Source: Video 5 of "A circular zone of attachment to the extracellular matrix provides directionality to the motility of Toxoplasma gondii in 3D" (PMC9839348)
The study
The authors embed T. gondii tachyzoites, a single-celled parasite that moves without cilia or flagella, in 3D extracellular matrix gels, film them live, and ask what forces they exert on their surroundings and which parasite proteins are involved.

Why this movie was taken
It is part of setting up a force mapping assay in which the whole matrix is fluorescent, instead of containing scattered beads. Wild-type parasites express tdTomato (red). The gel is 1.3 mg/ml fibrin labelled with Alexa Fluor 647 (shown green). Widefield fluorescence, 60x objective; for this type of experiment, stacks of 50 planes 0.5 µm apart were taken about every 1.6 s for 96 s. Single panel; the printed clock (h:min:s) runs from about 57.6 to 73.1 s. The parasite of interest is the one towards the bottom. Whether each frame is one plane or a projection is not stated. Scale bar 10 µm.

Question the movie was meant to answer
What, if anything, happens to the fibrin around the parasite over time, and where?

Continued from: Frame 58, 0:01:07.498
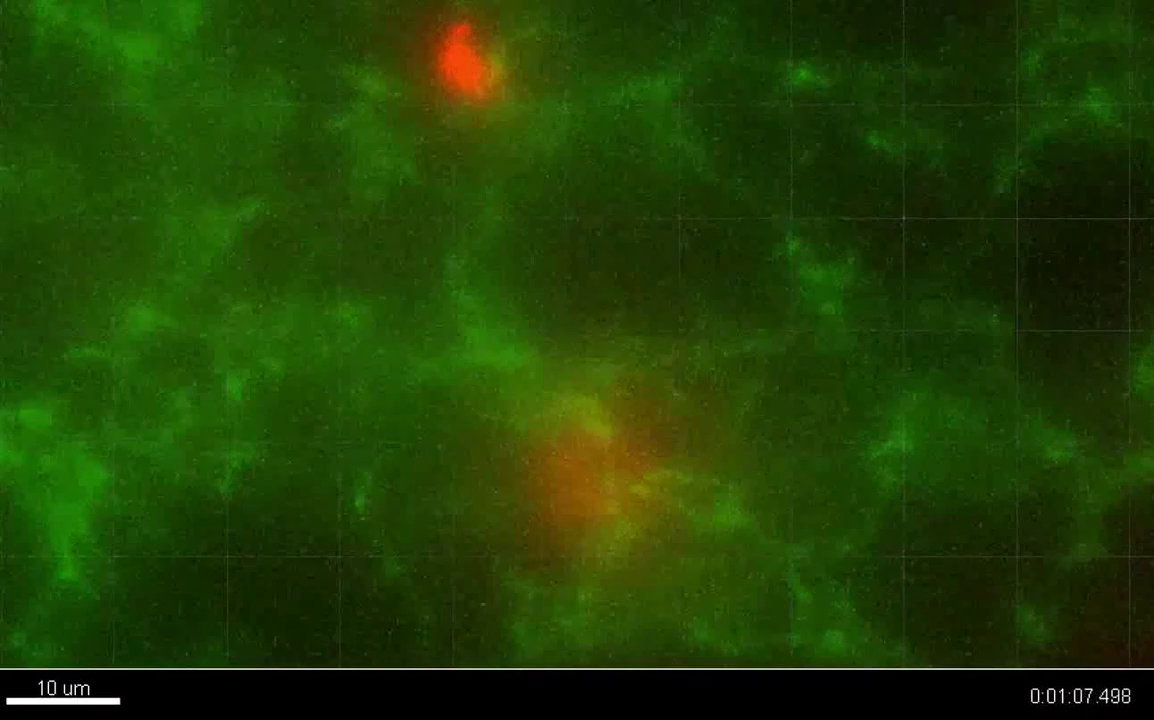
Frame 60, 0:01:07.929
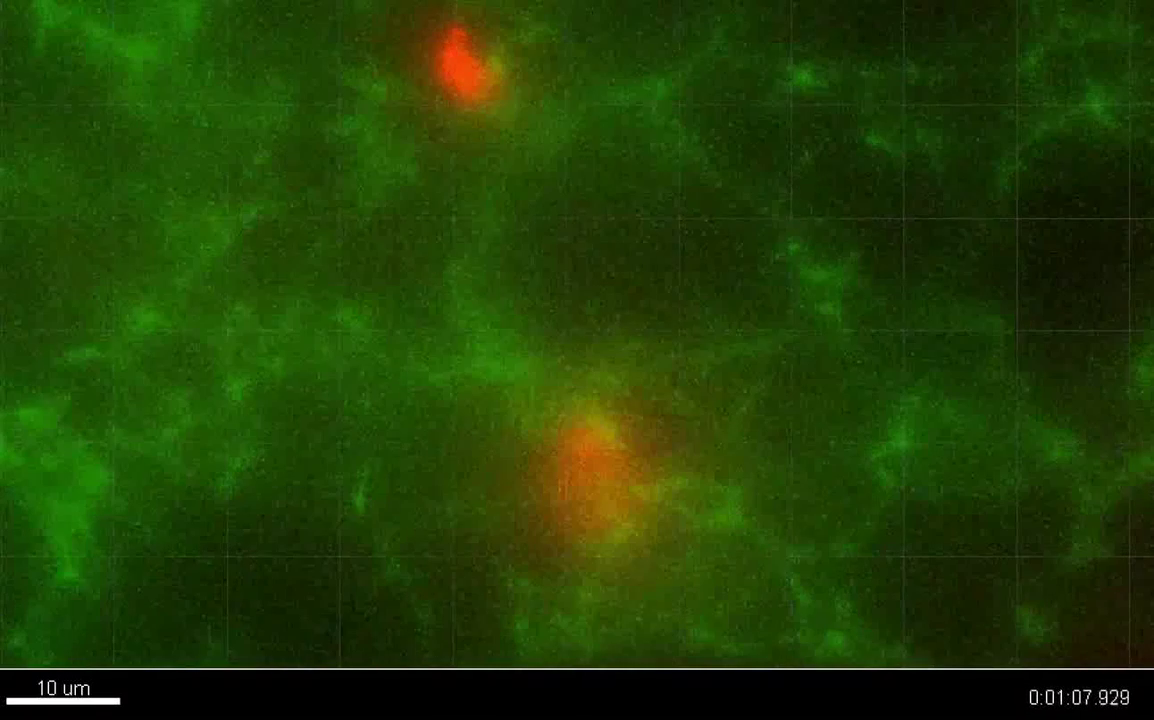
The tachyzoite of interest becomes more compact and turns or comes nearer to focus, and fibrin on the tract side is drawn toward it. Its tdTomato signal brightens into one elongated lobe, roughly 10-12 µm long with blur. The brightest part moves about 4 µm toward the tract's end, while the centre of the haze hardly shifts and the weaker second lobe fades. That suits a tilting or rotating cell better than one travelling away, though depth alone could brighten it.

The curved end of the tract now caps one end of the lobe and has moved about 0.8 µm toward the middle of the cell; the tract's brighter midpart shifts about 1 µm the same way. Fibrin 10-17 µm from the cell moves inward by about 0.45 µm on average, against less than 0.1 µm beyond that, so the whole gel has not slid. Fibrin on the opposite flank still runs to the cell without measurable displacement. Adhesins gripping near the capped end, hauled by MyoA, could pull like this. The tract also softens, so a focus change may contribute, and the motor itself is not visible. A tract that stays displaced or recoils would be more convincing.

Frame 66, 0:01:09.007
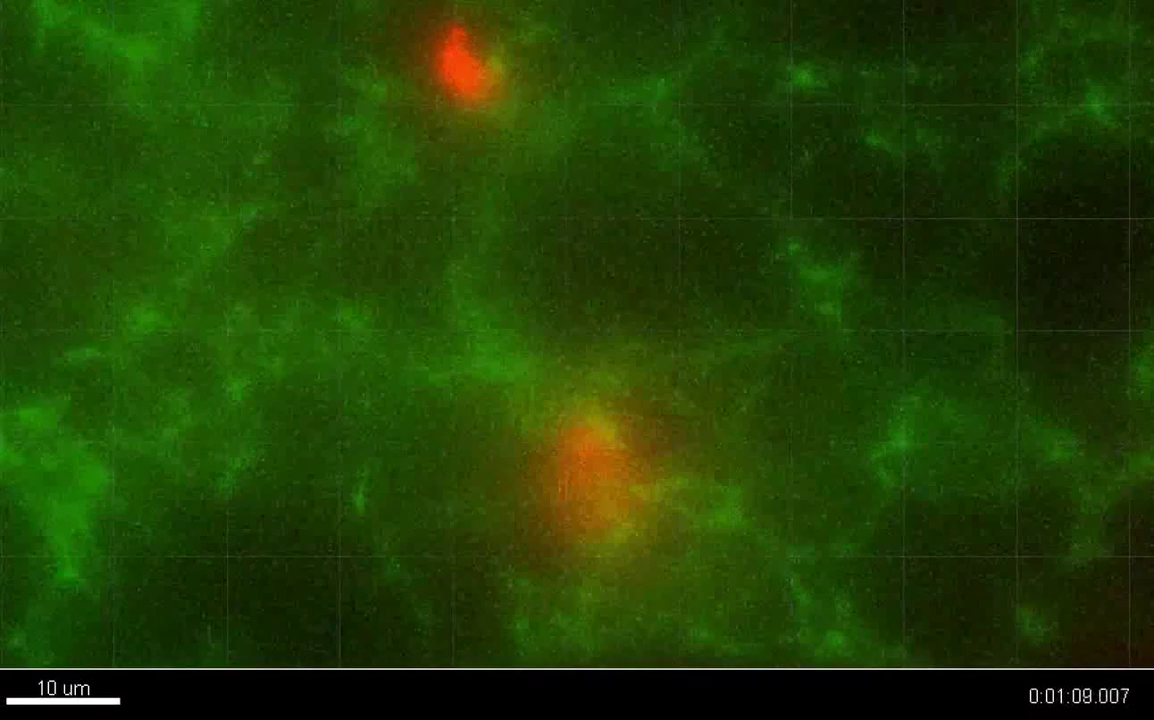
The tachyzoite of interest and the fibrin around it do not visibly change over this 1.1 s. The parasite's tdTomato signal stays a single elongated lobe, the curved fibrin patch still caps its end nearest the dense tract, and the streaks on the opposite flank still run from the cell to the nearby clump. Small texture differences in the gel away from both parasites are no larger than image noise.

The patch and tract have therefore not recoiled from the possible 1 µm inward shift described in the last note. That is what a sustained grip by adhesins under MyoA load would look like, but the interval is again shorter than one stack cycle, so this is probably the same sample of the gel and does not count as the persistence test. Local pulling near the capped end remains plausible and unproven. The second parasite and the fibrin beside it are also unchanged.

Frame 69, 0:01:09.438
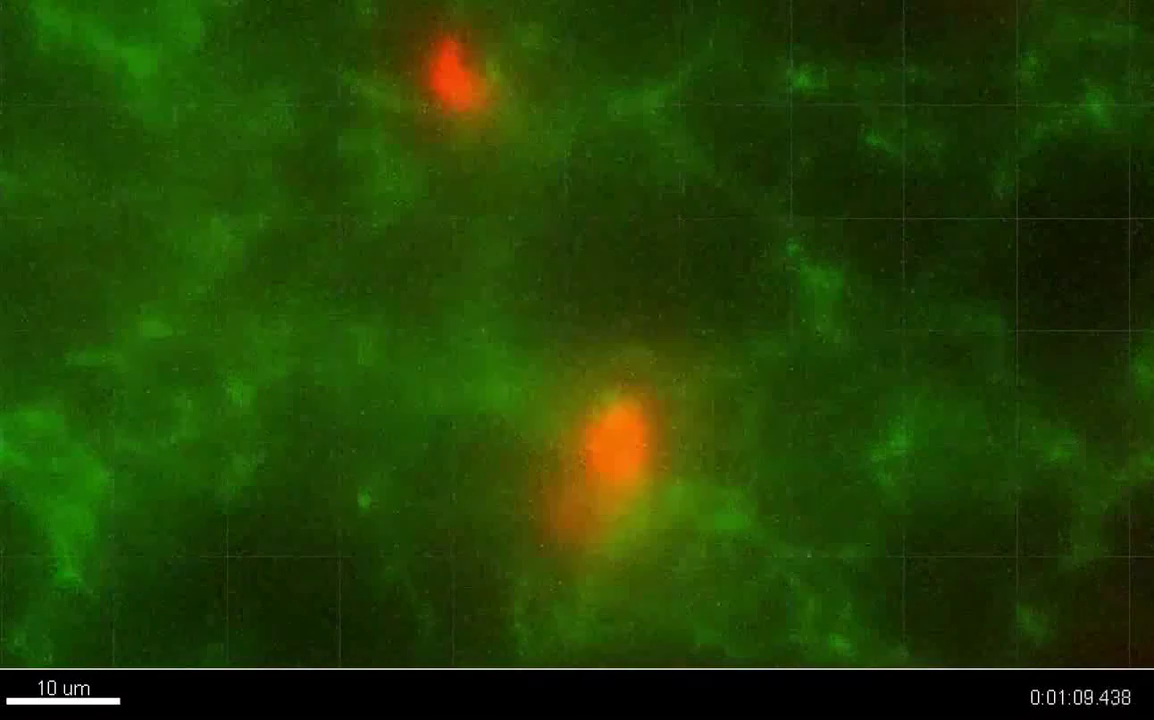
The fibrin mesh is hauled inward over a wide area as the tachyzoite of interest tilts or glides a short way and comes nearer to focus. Its tdTomato signal sharpens into an intense oval about 7 µm long, close to a whole tachyzoite, with a dimmer tail on one side. The brightest part lies about 3 µm from where it was. The tail could be the deeper part of a tilted cell, or a second position blended in, so which end is apical and which way the cell is heading remain open.

Fibrin beyond the dense tract and between the two parasites shifts about 0.7-1.5 µm toward the region of the cell and tract, and strands across the sparse region move a few tenths of a micrometre toward the cell. Fibrin on the far edge barely moves, so neither sideways drift nor a simple focus change explains the pattern. Fibrin along the cell's rear flank also brightens, as if compacted there. Adhesins gripping a connected network could spread a pull this far. Strands nearest the cell blur too much to follow, and the displacements converge somewhat to the tract side of the cell, so the exact grip site is unknown.

The second parasite shifts about 1 µm. Fibrin beside it moves nearly as far, so it is probably carried partly by the gel, though its own motility may add to the shift.

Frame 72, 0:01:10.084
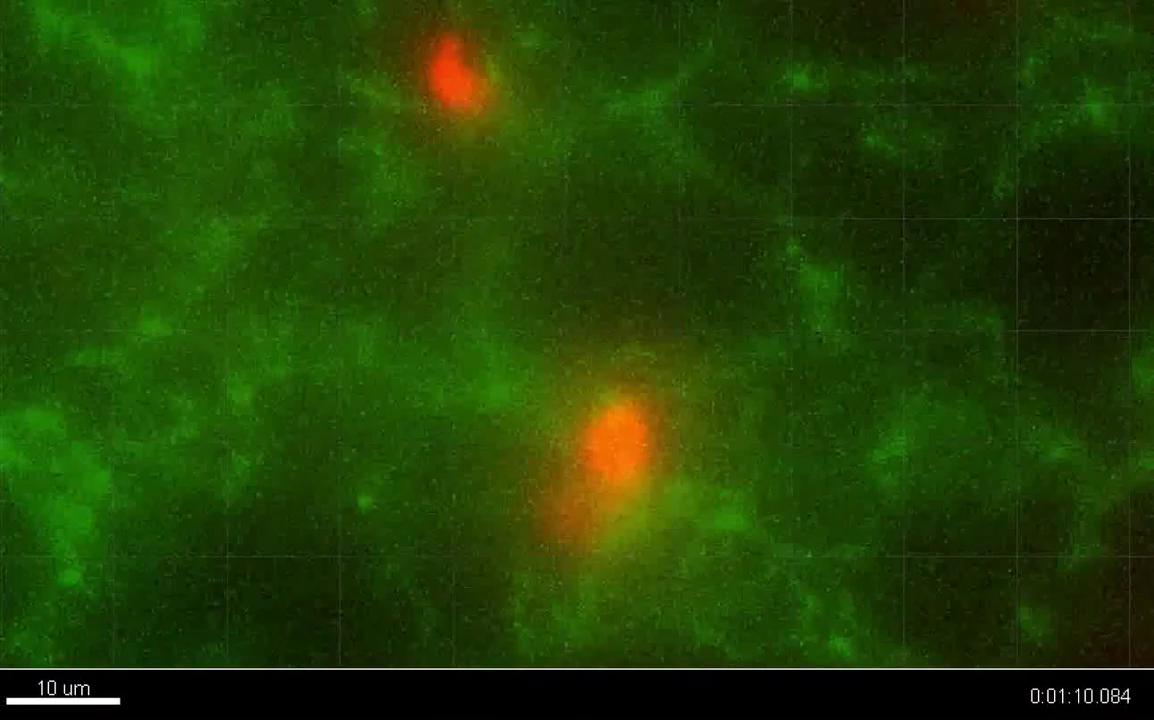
The tachyzoite of interest and its fibrin hold their arrangement over this 0.65 s. The parasite's tdTomato signal remains an intense oval with a dimmer tail on the same side, and the mesh beyond the dense tract stays in the inward position it reached in the last step. The gel turns grainier everywhere at once, including far from both cells, which is a compression refresh and not fibrin remodelling.

The end of the tract that capped the cell has not reappeared as a separate patch, so its loss was probably not just compression smoothing. It may lie over or under the bright cell, or have left the focal depth. The interval is shorter than one stack cycle, so the unchanged mesh is not yet evidence that adhesins under MyoA load are holding it. The next new sample will show whether the inward shift is kept or springs back. The second parasite is also unchanged.

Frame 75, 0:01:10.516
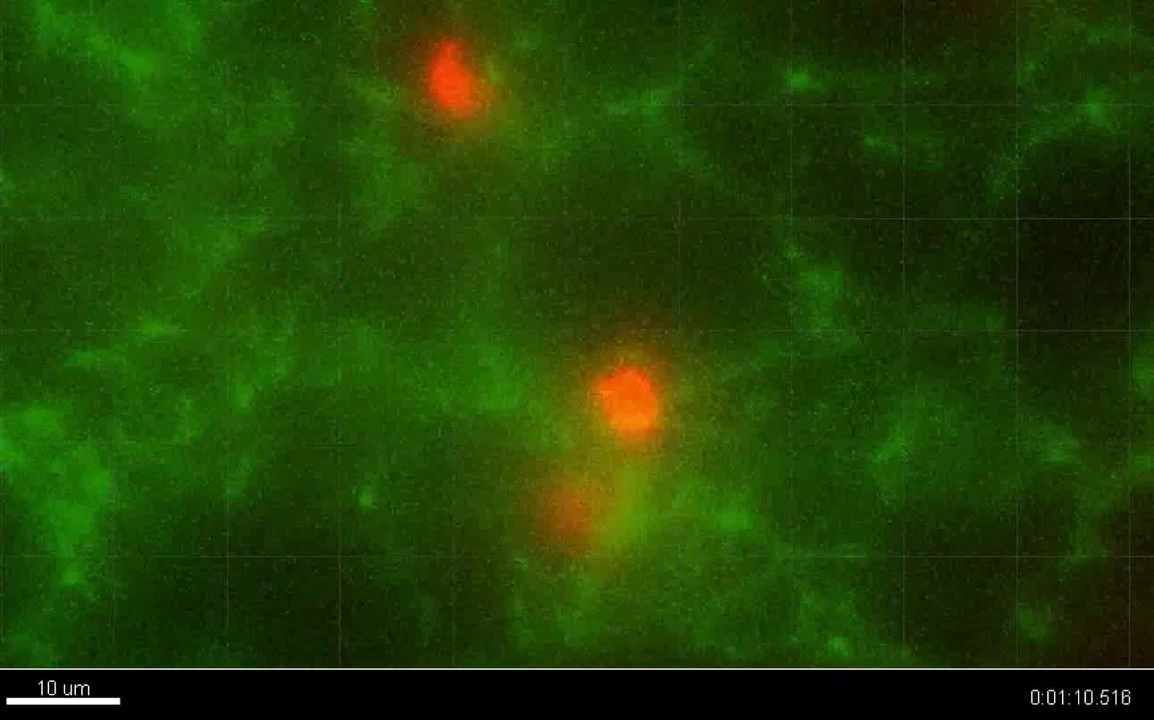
The tachyzoite of interest has probably glided forward, away from the clump on its flank and toward the second parasite, while the fibrin mesh stays drawn inward. Its bright tdTomato body moves about 4 µm and becomes rounder and sharper, as if coming into focus or being seen more end-on. Over one stack cycle, about 1.1-1.5 s in this clip, that is roughly 3-4 µm/s. This is above the 0.6 µm/s mean and 2 µm/s maximum reported for tachyzoites in Matrigel (PMC3906025), so a tilt or focus change may exaggerate it.

The dimmer signal stays behind and is now separate, about 10-11 µm from the bright body. That is too far for one 7 µm tachyzoite, so my earlier reading of the tail as the cell's deeper part looks less likely; it may be another, deeper parasite or lingering signal, and some earlier "rocking" could reflect two sources.

Fibrin beyond the tract and near the second parasite has not sprung back; this new sample keeps or slightly extends the inward shift, which fits a sustained pull. The dense fibrin streak along the cell's flank, already brighter in the previous step, now stands out behind the moving body. Adhesins may have compacted it, with the cell's departure uncovering it.

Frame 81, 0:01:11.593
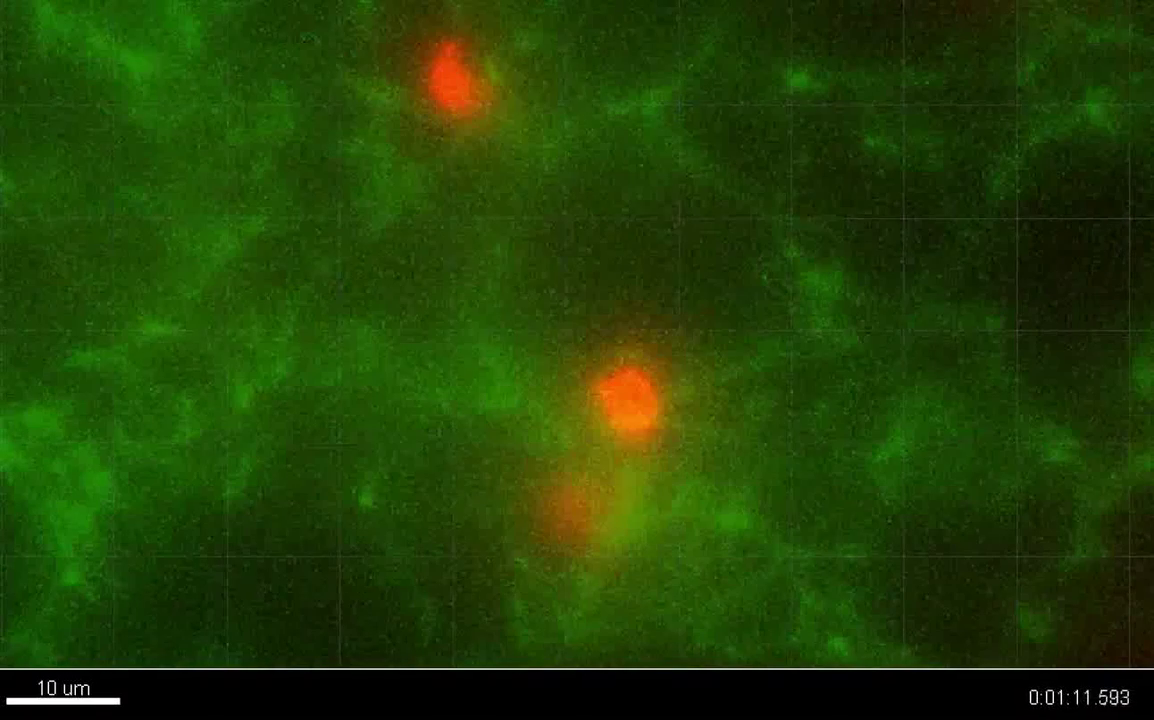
The tachyzoite of interest and the fibrin around it do not visibly change over this 1.1 s. The cell's tdTomato body stays round and sharp where its forward shift left it, the dimmer source remains about 11 µm behind, and the diffuse fibrin streak still lies between them, beside the dimmer source. The flanking clump, the dense tract and the second parasite also hold their places.

The interval is again shorter than one stack cycle, so this is probably the same sample of the gel, and it cannot show whether the parasite paused after gliding or whether MyoA is still loading the matrix. For the same reason, the streak's persistence does not yet separate fibrin gathered by adhesins from fibrin merely uncovered as the cell left. If the cell moves on, a streak that relaxes or spreads would suggest it had been held under load, while one that stays unchanged would suggest existing structure or lasting rearrangement.

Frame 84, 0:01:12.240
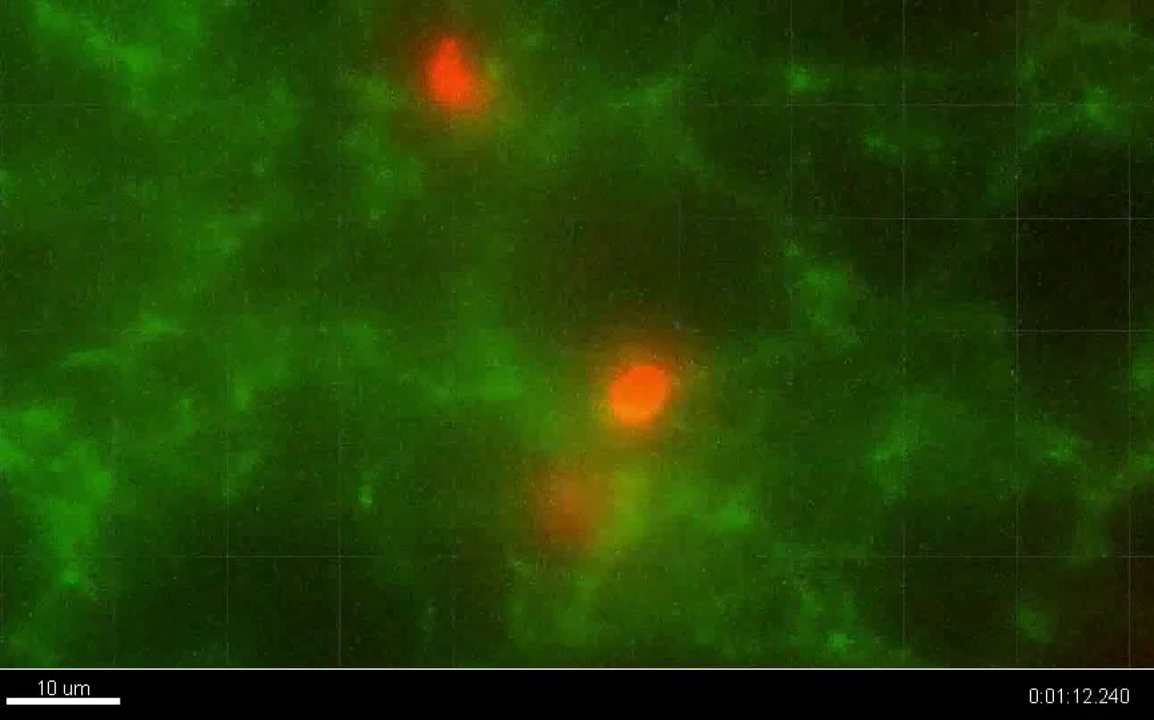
The tachyzoite of interest turns and creeps forward, and the surrounding mesh begins to relax. Its tdTomato body moves only about 1 µm, away from the dense tract, and its long axis swings from one diagonal to nearly the opposite one. At roughly 0.7 µm/s over one stack cycle, this is slower than the previous step. A rotating long axis would suit a corkscrewing cell seen partly end-on, with MyoA still working, but a change in tilt or depth could look similar.

Some of the fibrin beyond the tract moves back by about 0.5 µm, and the mesh more widely drifts outward by about 0.1 µm, partly undoing its earlier inward shift. A falling pull or slipping adhesins would do this, though the movement is small and fibrin texture changes across the whole gel. The fibrin streak behind the cell stays dense and does not follow the body.

The dimmer source shifts slightly, by under 1 µm, and persists about 11 µm behind, making another, deeper parasite somewhat likelier than lingering signal. The second parasite barely moves.

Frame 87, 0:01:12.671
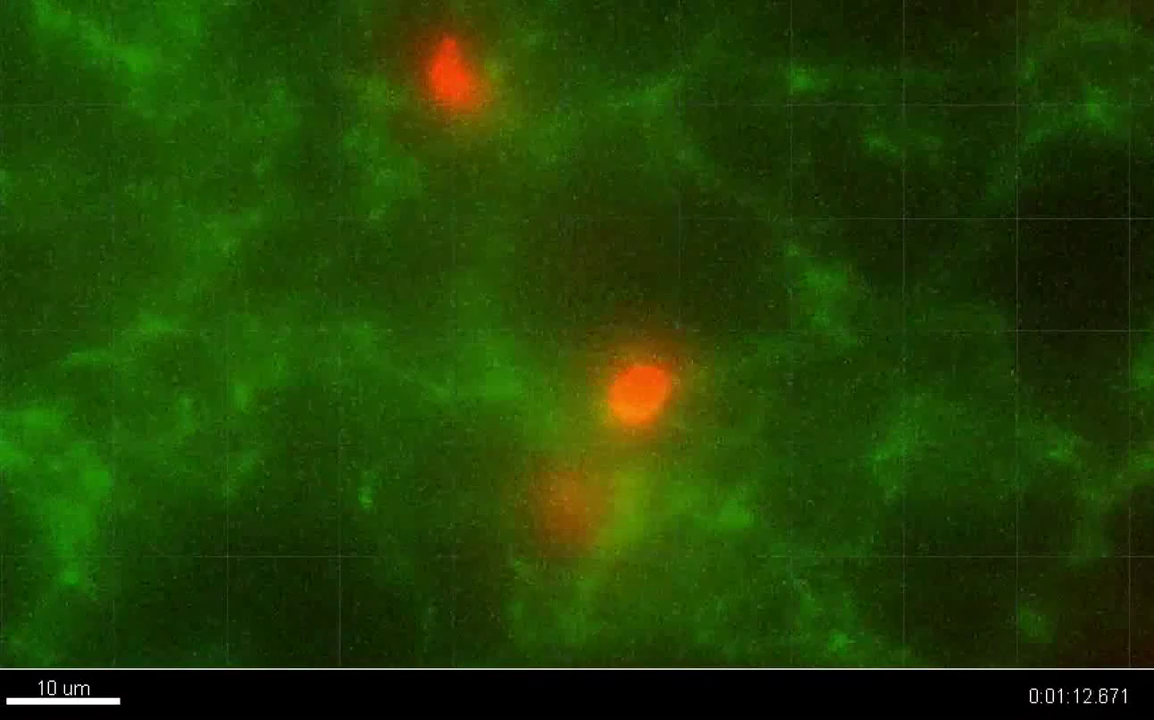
Neither the tachyzoite of interest nor the fibrin around it visibly changes over this 0.43 s. The cell's tdTomato body keeps the place and the tilted long axis it reached in the last step, and the fibrin streak still lies behind it, beside the dimmer source. The end of the dense tract, the flanking clump and the second parasite also hold, and the faint differences in gel texture occur everywhere at once, no larger than noise.

Because the interval is well under one stack cycle, this is probably the same sample of the gel, so it cannot show whether MyoA is still driving the cell or whether its adhesins are still gripping. The streak's unchanged shape likewise adds no new test of whether those strands are under load, were lastingly rearranged, or were there all along.

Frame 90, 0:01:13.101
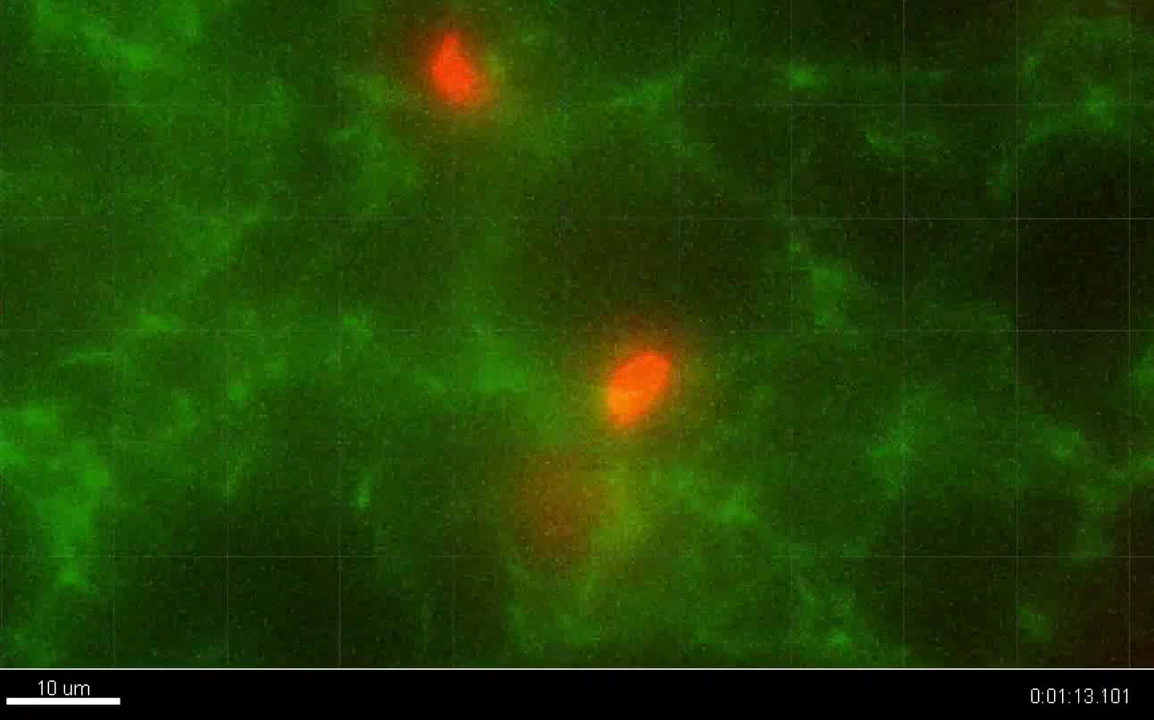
The fibrin mesh recoils as the tachyzoite of interest turns more side-on or comes closer to focus, with little net travel. The cell's tdTomato body lengthens from a near-round oval to a tapered one about 7 µm long and 4 µm wide, the proportions of a whole tachyzoite, while its centre moves only about 0.7 µm. A rotating cell driven by MyoA would fit. Which end is apical is still unclear.

Fibrin beyond the tract and beside the second parasite moves back about 0.5-0.7 µm, and over this and the preceding step it has recovered half or more of its earlier inward shift. The second parasite moves back about 0.4 µm in the same direction, as a cell carried by the gel would. The dense streak behind the cell of interest also dims and spreads, losing about half of the brightness it had gained. Together these fit an elastic network relaxing as adhesins let go or the pull weakens. The dimmer tdTomato source beside the streak fades too, so depth changes may add to its dimming, but they would not easily produce a coordinated return of fibrin.

As the clip ends, the mesh has shown inward displacement, a hold and a partial recoil, which supports pulling over pushing.

